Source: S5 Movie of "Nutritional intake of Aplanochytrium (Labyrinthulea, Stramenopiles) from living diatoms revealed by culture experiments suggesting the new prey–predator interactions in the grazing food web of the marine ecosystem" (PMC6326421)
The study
The authors ask where labyrinthuleans, single-celled marine heterotrophs that extend an ectoplasmic net from the cell, get their nutrients. They grow axenic labyrinthulean strains together with axenic diatoms (two-membered cultures), count cells and film them.

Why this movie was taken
Most of the filming used the diatom Skeletonema; this movie pairs Aplanochytrium sp. strain SEK 717 with a second diatom, Chaetoceros setoensis strain NIES 3712. The two-membered cultures use f/2, an inorganic algal medium. Single panel, transmitted light (differential interference contrast), no fluorescent marker; the yellow is the natural colour of diatom chloroplasts. Single vegetative Aplanochytrium cells are spherical, 5-10 µm across. The caption gives 16 h 19 min of observation; frame interval not stated, no clock printed. Scale bar 50 µm according to the movie caption (the related still figure gives 10 µm). The identification rests on caption and file order; the similar Skeletonema movie also has a 50 µm bar, so the diatom genus is not certain from the frames alone.

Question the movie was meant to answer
What happens to the Aplanochytrium and diatom cells, and how do they interact, when kept together over many hours?

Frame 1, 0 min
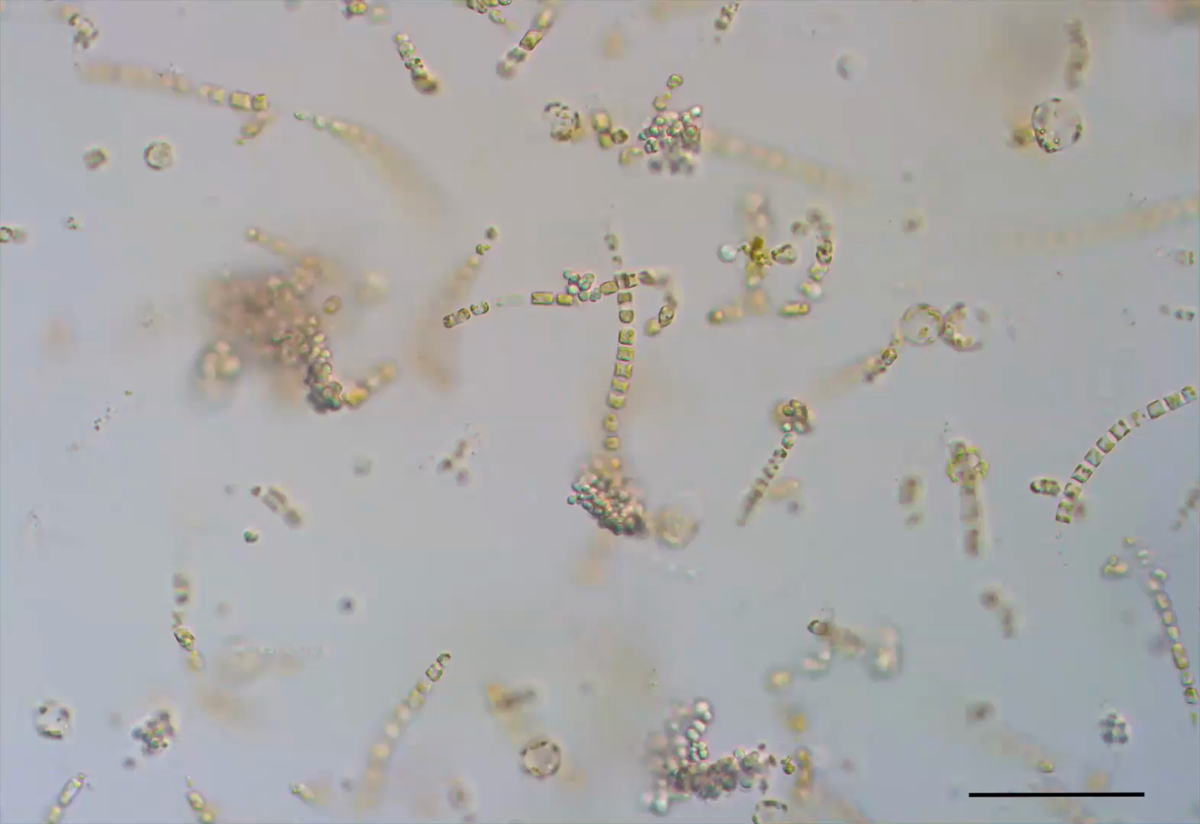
This is a two-species food system in which diatoms are almost the only source of organic carbon. In f/2, an inorganic medium, the diatoms photosynthesise with their yellow-brown chloroplasts inside silica walls. Aplanochytrium has no chloroplasts and must absorb organic matter. Labyrinthuleans do this through an ectoplasmic net, fine membrane-bound extensions that attach to surfaces, carry secreted enzymes and take up the products. The film asks whether Aplanochytrium lives on what diatoms leak, on dead cells, or by attacking living ones.

The encounter is already under way. Many diatom chains still hold pigmented cells in regular rows, while others are broken into short pieces or include shrunken, pale members. Small, colourless spheres, probably Aplanochytrium, are packed into grape-like clusters, several touching chains, including one at the end of the long central chain. Such clusters could come from division on a food source, from cells gathering there, or both; one frame cannot say. A few spheres lie alone. The larger round cells with chloroplasts against the wall are probably enlarged diatom cells, perhaps auxospores. No net is resolved, so contact does not yet show feeding, and the pale diatoms could have died of age or starvation.

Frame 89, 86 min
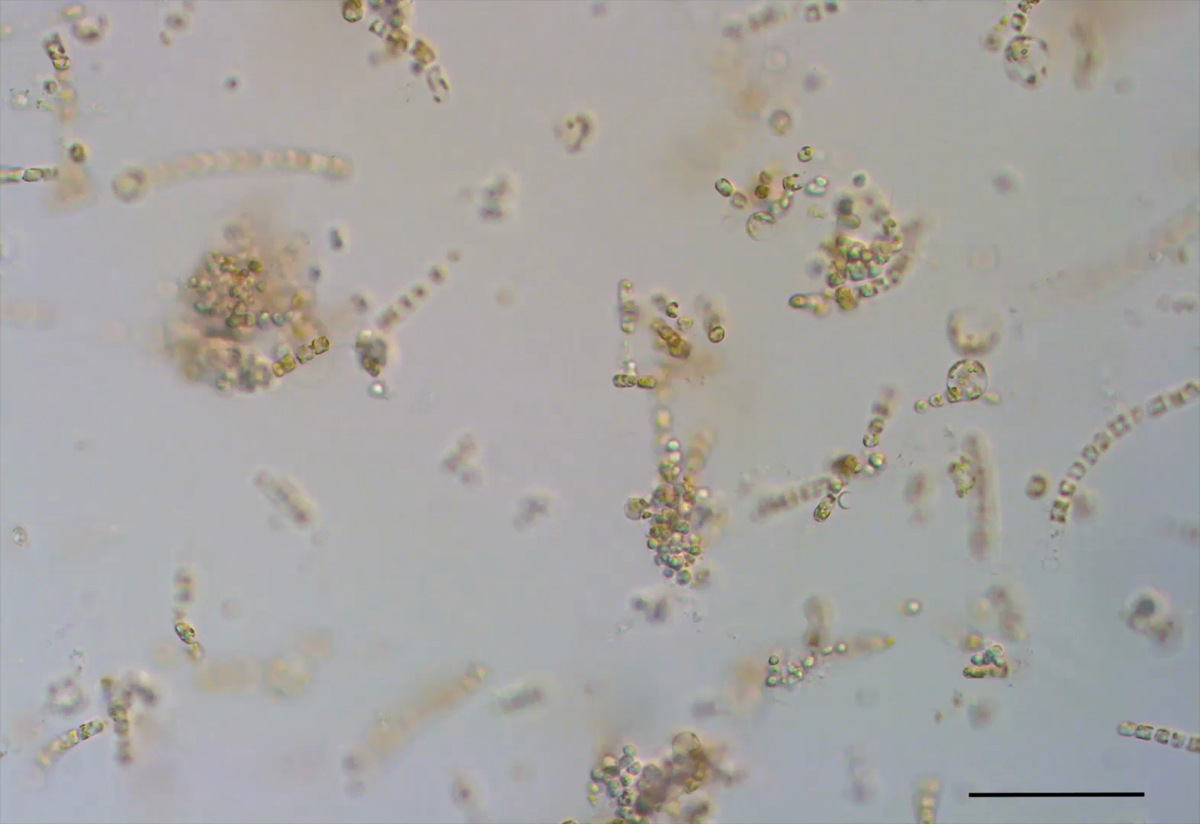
Aplanochytrium is probably hauling diatoms together, turning chance contacts into mixed feeding clumps. Through the first half hour the long central chain stays extended from its cluster. It then shortens while spheres spread up it and up a second chain that reaches the same cluster, and by 86 min pigmented diatom cells sit among the colourless spheres. The side chain that crossed it is not lost: after about 73 min it swings, folds and stands just above the cluster, its cells still pigmented. Near the upper cluster, a chain curves round to meet a second group of spheres by about 65 min and is packed into another compact clump.

Centric diatoms like these do not glide. Several small cell groups away from the clusters barely move, but the long chains near the left clump shift by more than 10 µm in the first ten minutes, so some drift or settling is present. Drift alone hardly explains chains that bend and fold onto clusters. Aplanochytrium is known to use its net for gliding (PMC3544814), and close-up films from the same study show threads reeling in Skeletonema; here, unseen threads probably pull, or the spheres pull as they travel along the chains.

Many gathered diatoms keep their pigment, so capture appears to precede visible digestion, and the targets are not only pale, dead cells. Gathering therefore helps build the clusters; division remains unproven.

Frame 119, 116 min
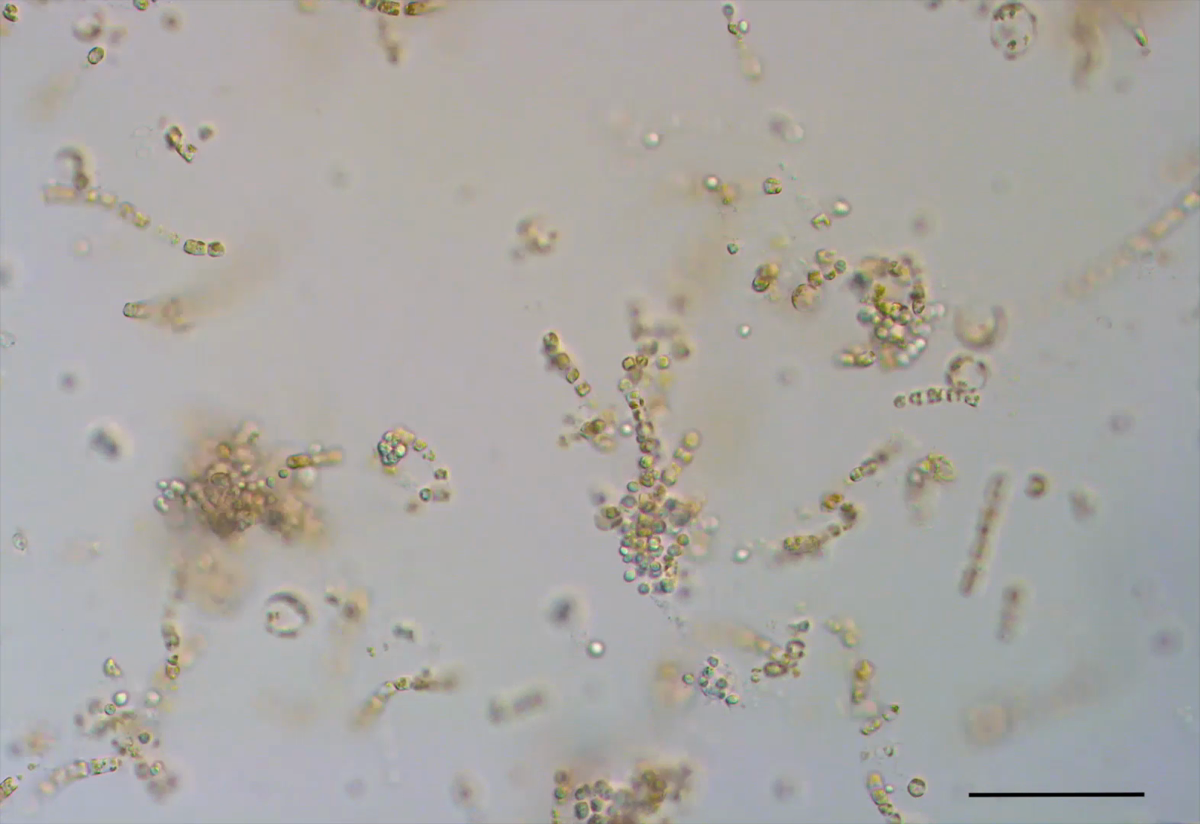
Aplanochytrium now appears to forage outward as well as gather inward. Below the large mixed clump, small colourless bodies, probably Aplanochytrium cells, bulge out, separate by about 101 min and reach a short, pale diatom chain by 106 min. That chain had stayed still until then; by 111 min it has turned, and by 116 min it has left its place. This timing fits cells gliding on net threads that attach to the diatoms and pull, although no thread is resolved.

In the central cluster, loose diatom pieces line up into a column leading into the spheres, while the spheres spread apart. Between the two large groups, a small rosette of about seven spheres holds one end of a short diatom chain. Between 90 and 94 min the chain's free end swings round by about 40 µm while the rosette hardly moves, and by 116 min the chain, still pigmented, forms a loop beside it. A swing about a fixed end suggests that the chain is held by the rosette, though flow could supply the push. More single spheres lie free. Clusters therefore seem to release cells as well as collect them.

The large clump shifts and changes depth abruptly after 111 min, and a long, separate chain leaves its place, so settling or flow contributes more than I allowed earlier. Clear digestion and division remain unseen.

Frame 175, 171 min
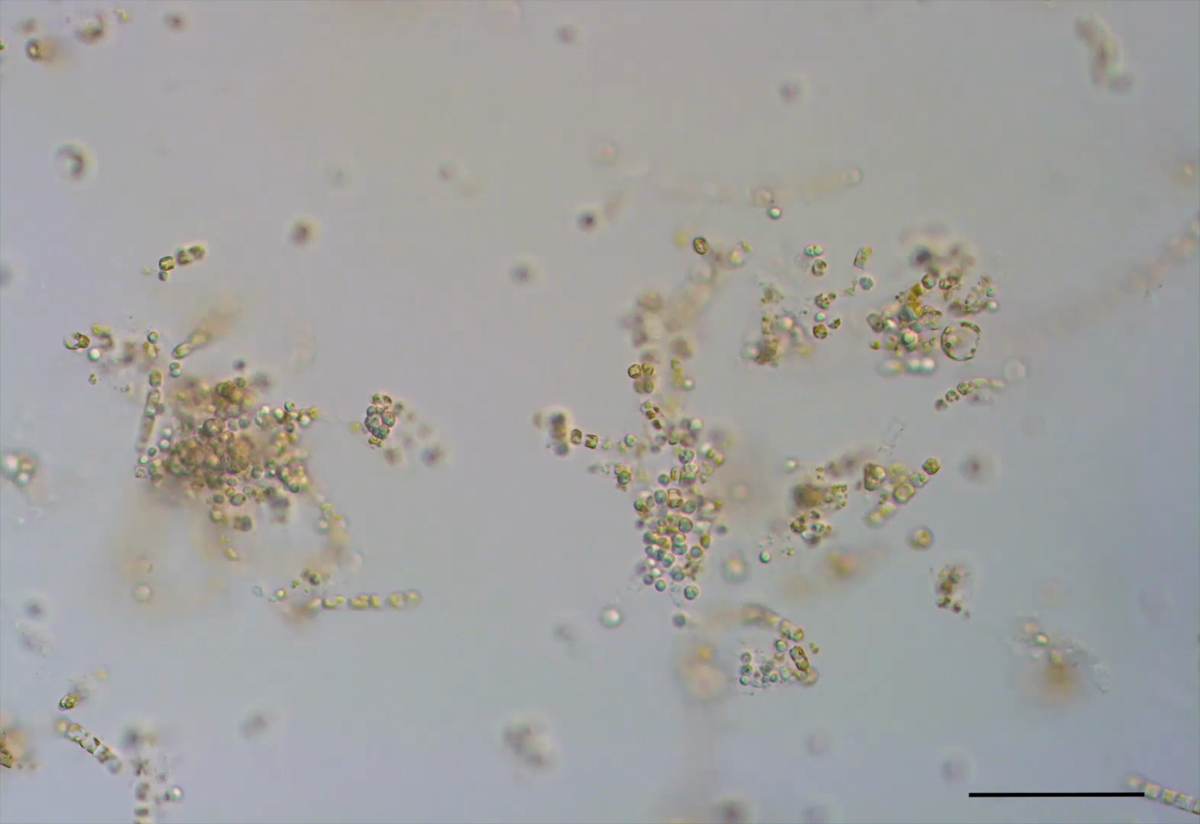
Aplanochytrium is now sweeping diatoms out of the surrounding medium from several directions, probably by pulling on net threads. The large left clump stays nearly in place while chains above it close in and one comes to lie along its flank by 144 min; below, another chain is drawn up and stays joined to it by a strand of cells. Convergence from opposite sides argues against a single current, though a few cells at the field edges still come and go and could be drifting.

A fine line now seems to run between this clump and the neighbouring rosette. It may be the first visible net thread, but could be mucilage or a diatom seta. The rosette's spheres, already a tight group, keep their arrangement; the loop of pigmented diatom cells beside them tightens slightly by about 140 min, then tilts out of focus and is still there at 171 min, so these diatoms are held but not yet merged with the spheres.

In the central cluster, a side chain swings in and colourless spheres spread up the diatom column. Below, a pigmented chain folds over a small group of spheres. Many captured diatoms keep their pigment, so gathering still outpaces any visible digestion.

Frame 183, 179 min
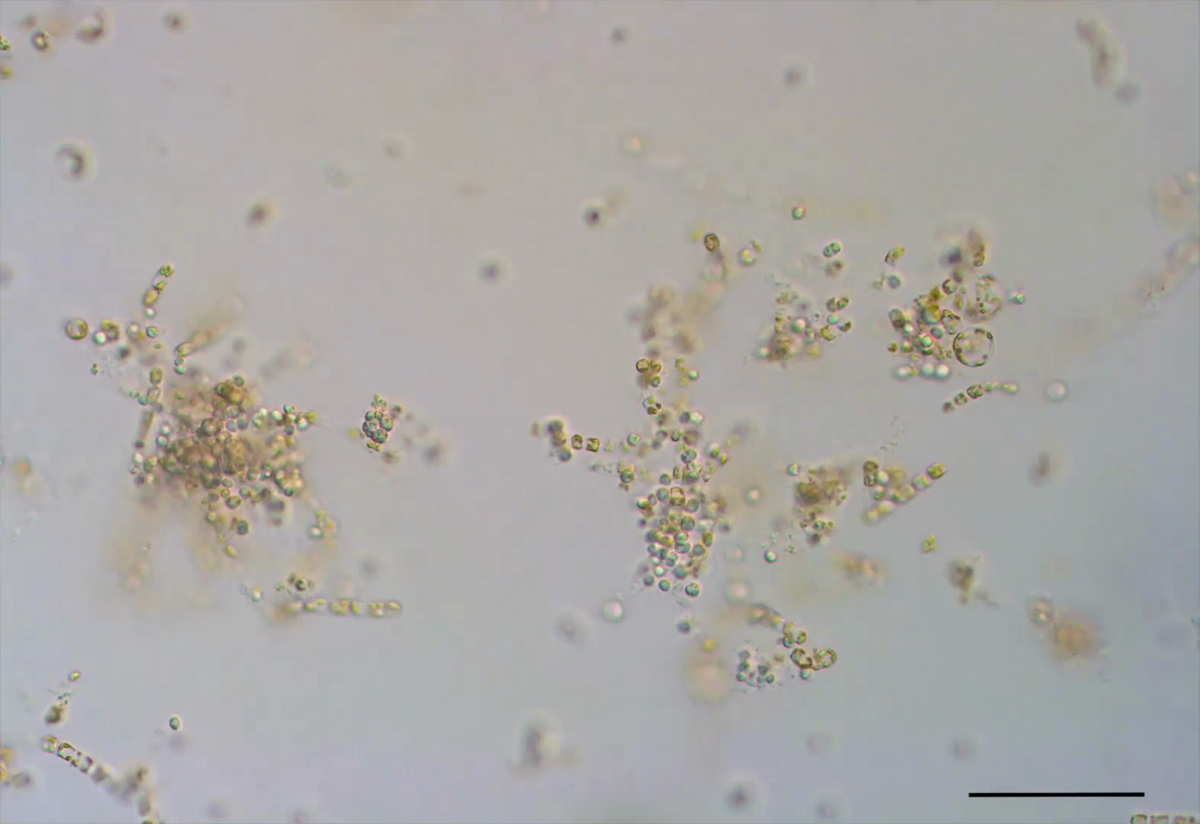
Aplanochytrium is mostly holding the diatoms it has gathered, with only local rearrangement. Above the left clump, a short pigmented chain swings in, with a colourless sphere at its leading lower tip, and by about 177 to 179 min that tip lies against cells at the clump's edge. The sphere's position suggests that Aplanochytrium leads the chain in, perhaps by gliding along or reeling in a net thread, though drift could also turn a tethered chain. The lower chain stays attached, and the central cluster hardly changes.

Below the right-hand groups, a round pigmented cell becomes a small, irregular yellow body within two minutes after 171 min and stays that way. This may be a diatom protoplast collapsing, which would release organic matter, but no Aplanochytrium visibly touches it, and a turn of the cell or loss of focus could look similar. Nearby colourless, box-like outlines are probably empty frustules, already present at 171 min.

Several right-hand groups shift outward together while unfocused cells farther left move the opposite way, so water movement at different depths probably contributes. Contact-dependent killing remains unproven.

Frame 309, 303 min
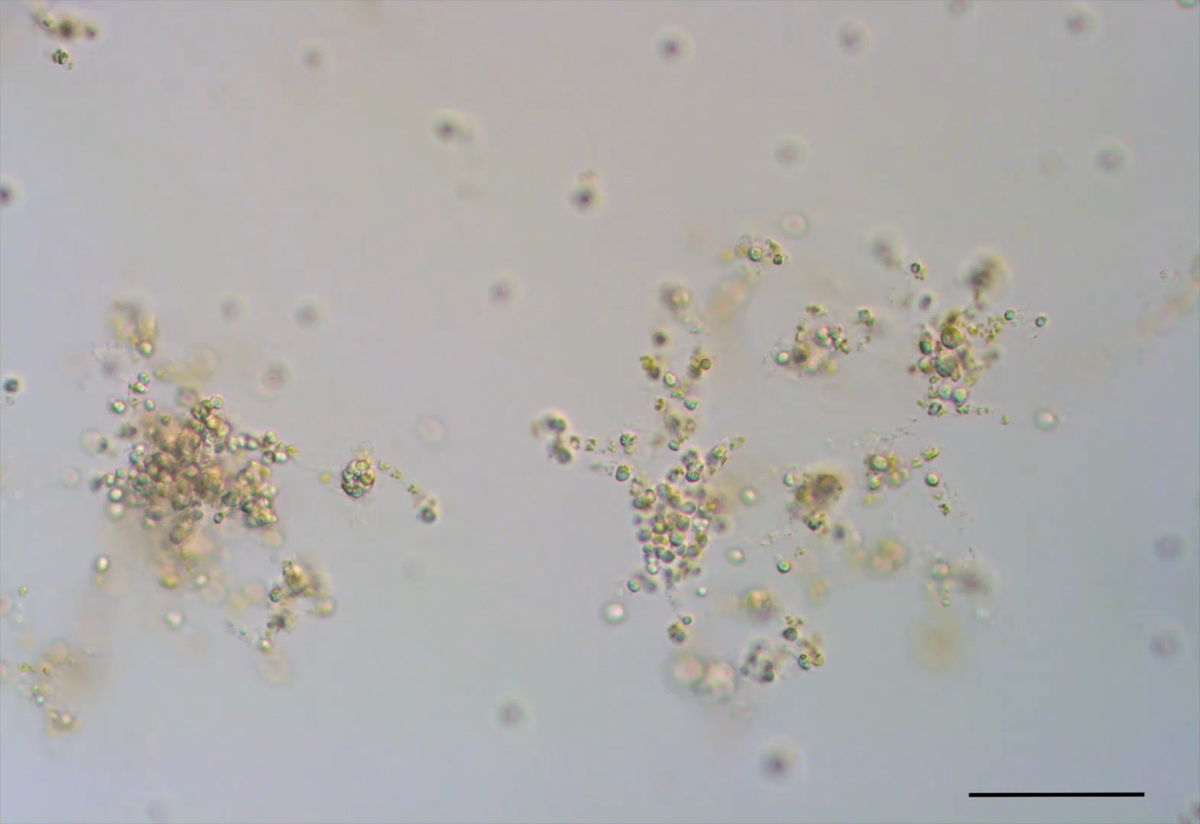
Aplanochytrium has probably moved from gathering diatoms to digesting them, and intact diatom cells are now scarce. The pigmented chain below the left clump shortens to a stub by about 200 min, draws toward the clump, and by about 260 min is a compact knot with pale granules. The loop of pigmented diatom cells held by the rosette is reduced, nearly in place, to a string of granules ending at a single sphere. On the right, the orderly chains become scattered yellow bodies and strings of tiny granules, and the large round diatoms are no longer recognisable. Secreted enzymes could have opened these cells, with the granules being leftover chloroplast and cytoplasm; in close-up films from the same study, Skeletonema cells joined to a cluster by threads lose their pigmented contents in place. Self-lysis, drift or defocus may explain some losses.

The line from the left clump to the rosette persists while both shift together and the central cluster stays put, so it is probably a real tether. Faint, fringed material now surrounds the rosette, which may be ectoplasmic net or debris.

Most of the loss of yellow pigment happens before about 260 min; afterwards the clusters hold position, perhaps absorbing products. The Aplanochytrium clusters persist as their prey declines, but I still cannot identify a division.

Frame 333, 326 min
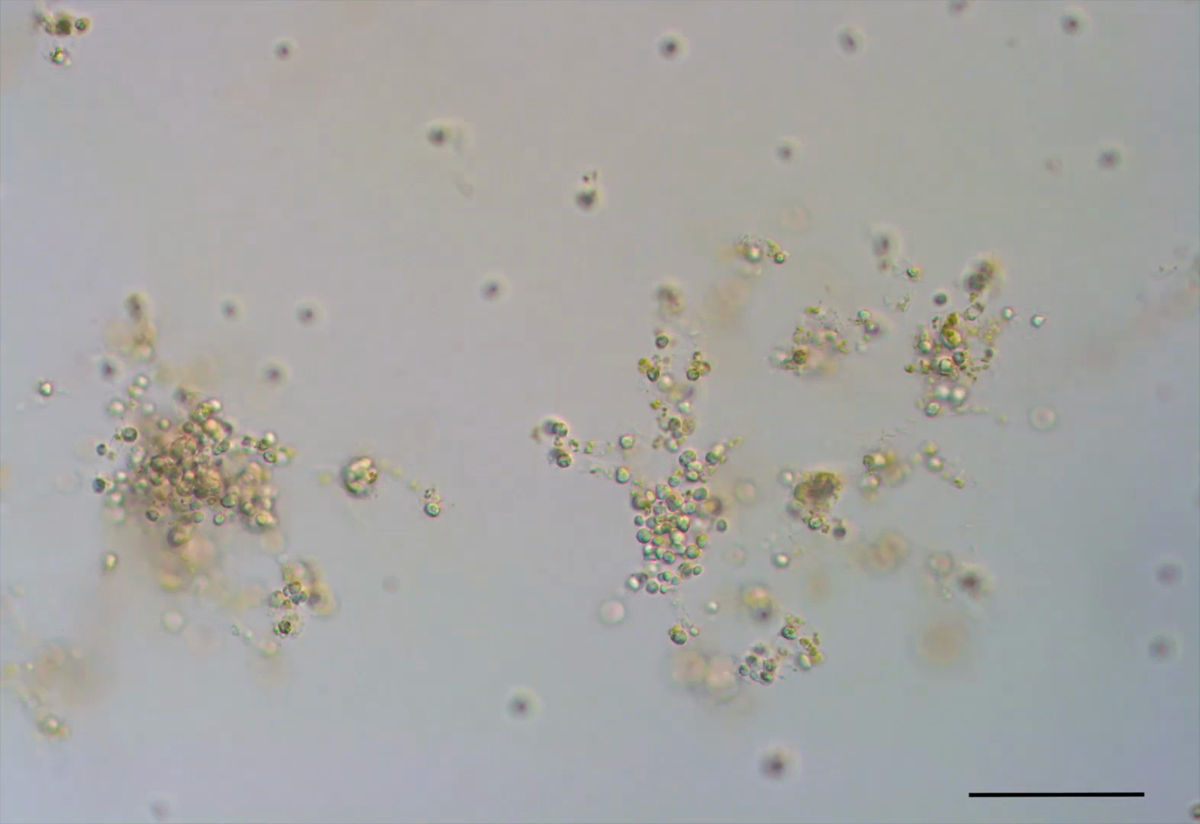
Aplanochytrium stays in its feeding aggregates, with no new chain captured and no clear further loss of pigmented diatom bodies. This slow phase fits absorption of material already released from the diatoms, but uptake itself is invisible here.

The clearest movement is by one free sphere, probably an Aplanochytrium cell, which travels toward the left clump at roughly half a micrometre per minute, slowing by 326 min without yet joining it. A short, faint line extends from its clump-facing side from about 318 min and may be the net thread on which it glides. The clump hardly moves, and an unfocused cell in open water shifts the opposite way, so bulk flow across the whole field is unlikely, though local drift remains possible.

The rosette turns from a knobbly cluster into a smoother body between 311 and 315 min, when focus changes across the field, so I do not read this as fusion or division. Its tether to the clump also fades then and need not have broken. The granule string on its other side still links it to a small cell group, supporting a lasting attachment.

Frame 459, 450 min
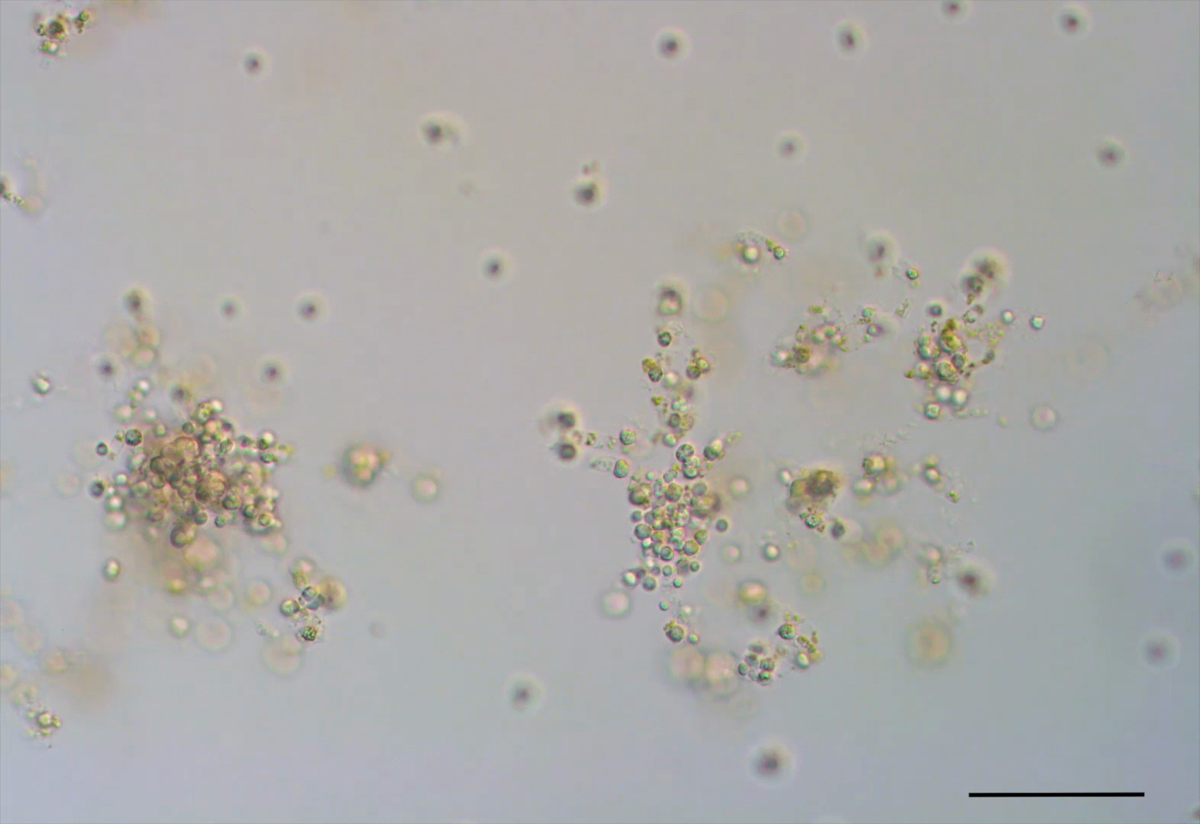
Aplanochytrium is probably feeding and growing inside nearly motionless aggregates. No new diatom is captured, yet several spheres that stay in sharp focus enlarge: one on the edge of the left clump and another beside a pale diatom outline in the central cluster each widen by roughly a tenth, about a third more volume. Uptake is not visible, but with no chain arriving, growth on material already released from diatoms is the simplest source; swelling by water uptake could look similar. Yellow remains persist among the central cluster's upper cells and in the right-hand groups, so visible breakdown of pigment has slowed.

Within the central cluster, a lobed group loosens after about 420 min, and one small sphere separates from it by 450 min. This could be a first daughter leaving, or a small cell emerging from the crowd. The spheres lying free beside the left clump have not joined it.

The rosette and its small partner group blur and shift slightly together, the partner most clearly between 368 and 388 min, while the central cluster stays sharp. They have probably changed depth as a linked pair, which supports an attachment between them. At the field's left edge, a thin granular string appears by about 347 min, swings and largely defocuses without being reeled in, so loose diatom debris is not always gathered.

